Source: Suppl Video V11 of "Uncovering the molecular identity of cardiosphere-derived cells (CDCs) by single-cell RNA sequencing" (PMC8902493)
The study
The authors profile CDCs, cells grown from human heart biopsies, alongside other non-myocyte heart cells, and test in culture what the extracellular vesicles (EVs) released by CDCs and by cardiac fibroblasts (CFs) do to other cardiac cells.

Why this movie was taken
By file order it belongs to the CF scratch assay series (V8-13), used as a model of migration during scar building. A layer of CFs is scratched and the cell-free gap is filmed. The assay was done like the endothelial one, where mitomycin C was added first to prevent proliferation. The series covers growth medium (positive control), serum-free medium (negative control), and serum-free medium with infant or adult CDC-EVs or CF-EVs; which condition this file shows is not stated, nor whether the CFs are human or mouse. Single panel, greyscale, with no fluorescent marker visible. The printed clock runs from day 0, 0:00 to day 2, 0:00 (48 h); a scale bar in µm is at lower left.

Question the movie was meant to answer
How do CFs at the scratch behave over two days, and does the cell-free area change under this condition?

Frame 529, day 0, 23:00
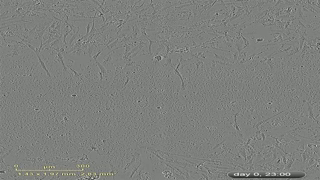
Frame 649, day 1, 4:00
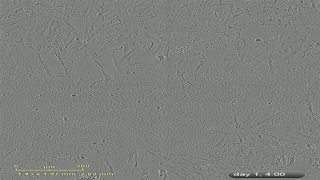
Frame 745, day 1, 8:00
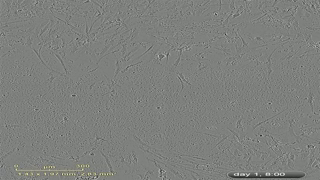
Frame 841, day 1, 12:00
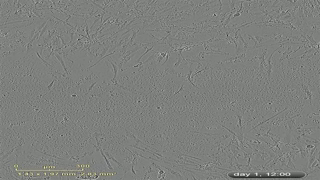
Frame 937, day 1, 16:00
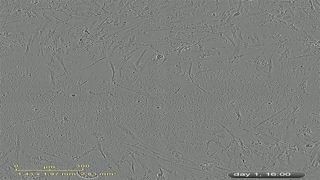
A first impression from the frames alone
Two leader tips converge, then a small separate spindle appears at the meeting point. Seen: by about day 1, 3:00 a thin line lies between the two tips. By 5:00 the outer spindle's leading end curves along it toward its neighbour. From 6:00 to 8:00 the outer cell's distal part thins and a faint patch sits at the junction. By 10:00 to 12:00 a compact spindle lies there, while the outer spindle has lost its long leading end. This body later elongates into one of the deepest cells on that side. Established: colliding fibroblasts often retract and repolarise away (contact inhibition of locomotion). Inference: there are three readings. A flattened third cell could already have lain between the tips, possibly the one that rounded at about 19:00 on day 0. Cytoplasm could have pinched off the outer leader as a motile fragment. Or the outer cell's body could have moved into its own leading process and left a tail behind. The later growth favours a whole cell. Even then, a nearly invisible flat cell becoming a leader would mean that visible spindles undercount the invading cells.

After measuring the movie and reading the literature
The "new" spindle was probably a third cell
In one event, the small cell that seems to appear between two leading heart fibroblasts is most likely a neighbour that was already there, probably one that had rounded up and re-spread earlier, rather than a piece broken off either leader.

Two long human cardiac fibroblasts lead the upper front on the left. The first reader saw a line between their tips, the outer leader withdraw, and a small separate spindle appear at the junction. Most of this is in the pixels, for one event in one movie of about 49 hourly images.

The evidence against my reading comes first. A backward linker started on the new spindle reached the outer leader in 8 of 9 settings and the rounded cell in 1. A forward linker stuck on the inner leader. Both leaders are constant bright ridges that attract such linkers, but unaided tracking does not settle the origin. The signal is weakest at hours 25-29, where it touches the inner leader and mostly fails a strict noise threshold.

The evidence for a third cell is mainly order and position. The line exceeds every matched empty-gap window at hours 27-29 and shows no codec row bias. It is present while the outer tip is still in place, and it arises on the inner side, where a separate body had just arrived. By eye, that body goes back to a spindle at hours 16-18 that rounded at 19-20 and re-spread. When both leaders are masked, 9 of 9 backward linkings reach the rounded cell, and the path scores above all 32 null paths. Masking removes the main rivals by design, so this shows only that the route is not random. I put a third cell at about 80%, and the rounded cell as its origin at about 70%.

The movie is squashed about 2.4-fold vertically (portrait panels). The 'compact' spindle is therefore about 110 um long, a whole-cell length, and a cell lying across the gap fills about one row. That helps explain its faintness and disfavours a fragment, but no nuclear or membrane label exists to prove it.

One part of the report is wrong: the body does not become the long deep spindle. It rounds again and turns right, while another body elongates behind it.

A similar line-to-spindle sequence occurs in 1 of 5 other movies opened, the serum-free control, where the leader did not withdraw. Searches of the others were partial. Withdrawal thus followed 1 of 2 such encounters, and its cause is untested.

The paper measures only cell-free area. Withdrawal on contact is classical contact inhibition. What remains is a practical caution about faint transverse cells in compressed movies.

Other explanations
1. Fragment pinched from the OUTER leader (about 5%). For: it lost its distal part as the body appeared; unmasked linking leads to it in 8 of 9 settings. Against: the line existed before that loss and from the inner side; body of whole-cell length.
2. Outer cell body moved into its own process, leaving a tail (about 6%). For: same linking result; a faint strand joins them at h29-32. Against: the outer body stays visible to h37 together with the spindle.
3. Fragment or process from the INNER leader (about 6%). For: signal touches its tip at h25-28; forward linker stays on it. Against: tip unchanged to h38; separate body with bright gap at h24.
4. Compression or texture (about 3%). For: one-row line in a 180-row video. Against: above all null windows at h27-29, no row-phase bias, moves.
5. The rounding was a division and the spindle a daughter; this would still be a third cell. Only one clear re-spread body is seen at h21-22 and mitomycin C was used, but hourly images cannot exclude it.
The decisive test (nuclear and membrane label, or original full-resolution frames) cannot be run here.

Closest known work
Nearest: PMC4761371 (opened), review of contact inhibition of locomotion, including type I with contraction of the leading edge, first seen in chick heart fibroblasts. Same: a fibroblast's front end withdraws as a neighbour arrives. Differs: established with observed collisions; here one event of uncertain cause. Nothing mechanistic is left as new.
PMC10165398 (opened): interphase cells can round after partial loss of adhesion. Same: rounding without division is possible. Differs: HeLa cells with induced detachment.
PMC7996888 (opened): changing shape and density make automatic tracking in phase-contrast scratch movies hard. Same: tracking limit. Differs: glioma cells and wound edge, not faint transverse cells.
PMC12341899 (search result only): enucleated-cell locomotion, relevant only to the fragment reading.

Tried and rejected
Forward strongest-ridge linking from h23: stuck on the inner leader, counts against automatic support. Unmasked backward linking: 8 of 9 to the outer leader, reported as contrary. Dark-blob count of rounded cells: returned zero in the main movie where one is visible, so discarded. Energy kymograph: the spot near (66,77) is mixed with the inner leader, and most points at h25-28 and h32-33 on the path did not exceed the 99th noise percentile. Partial searches of V10, V12, V13 and overview of V8: no clear repeat. Drift, holds, codec row phase and aspect ratio checked.

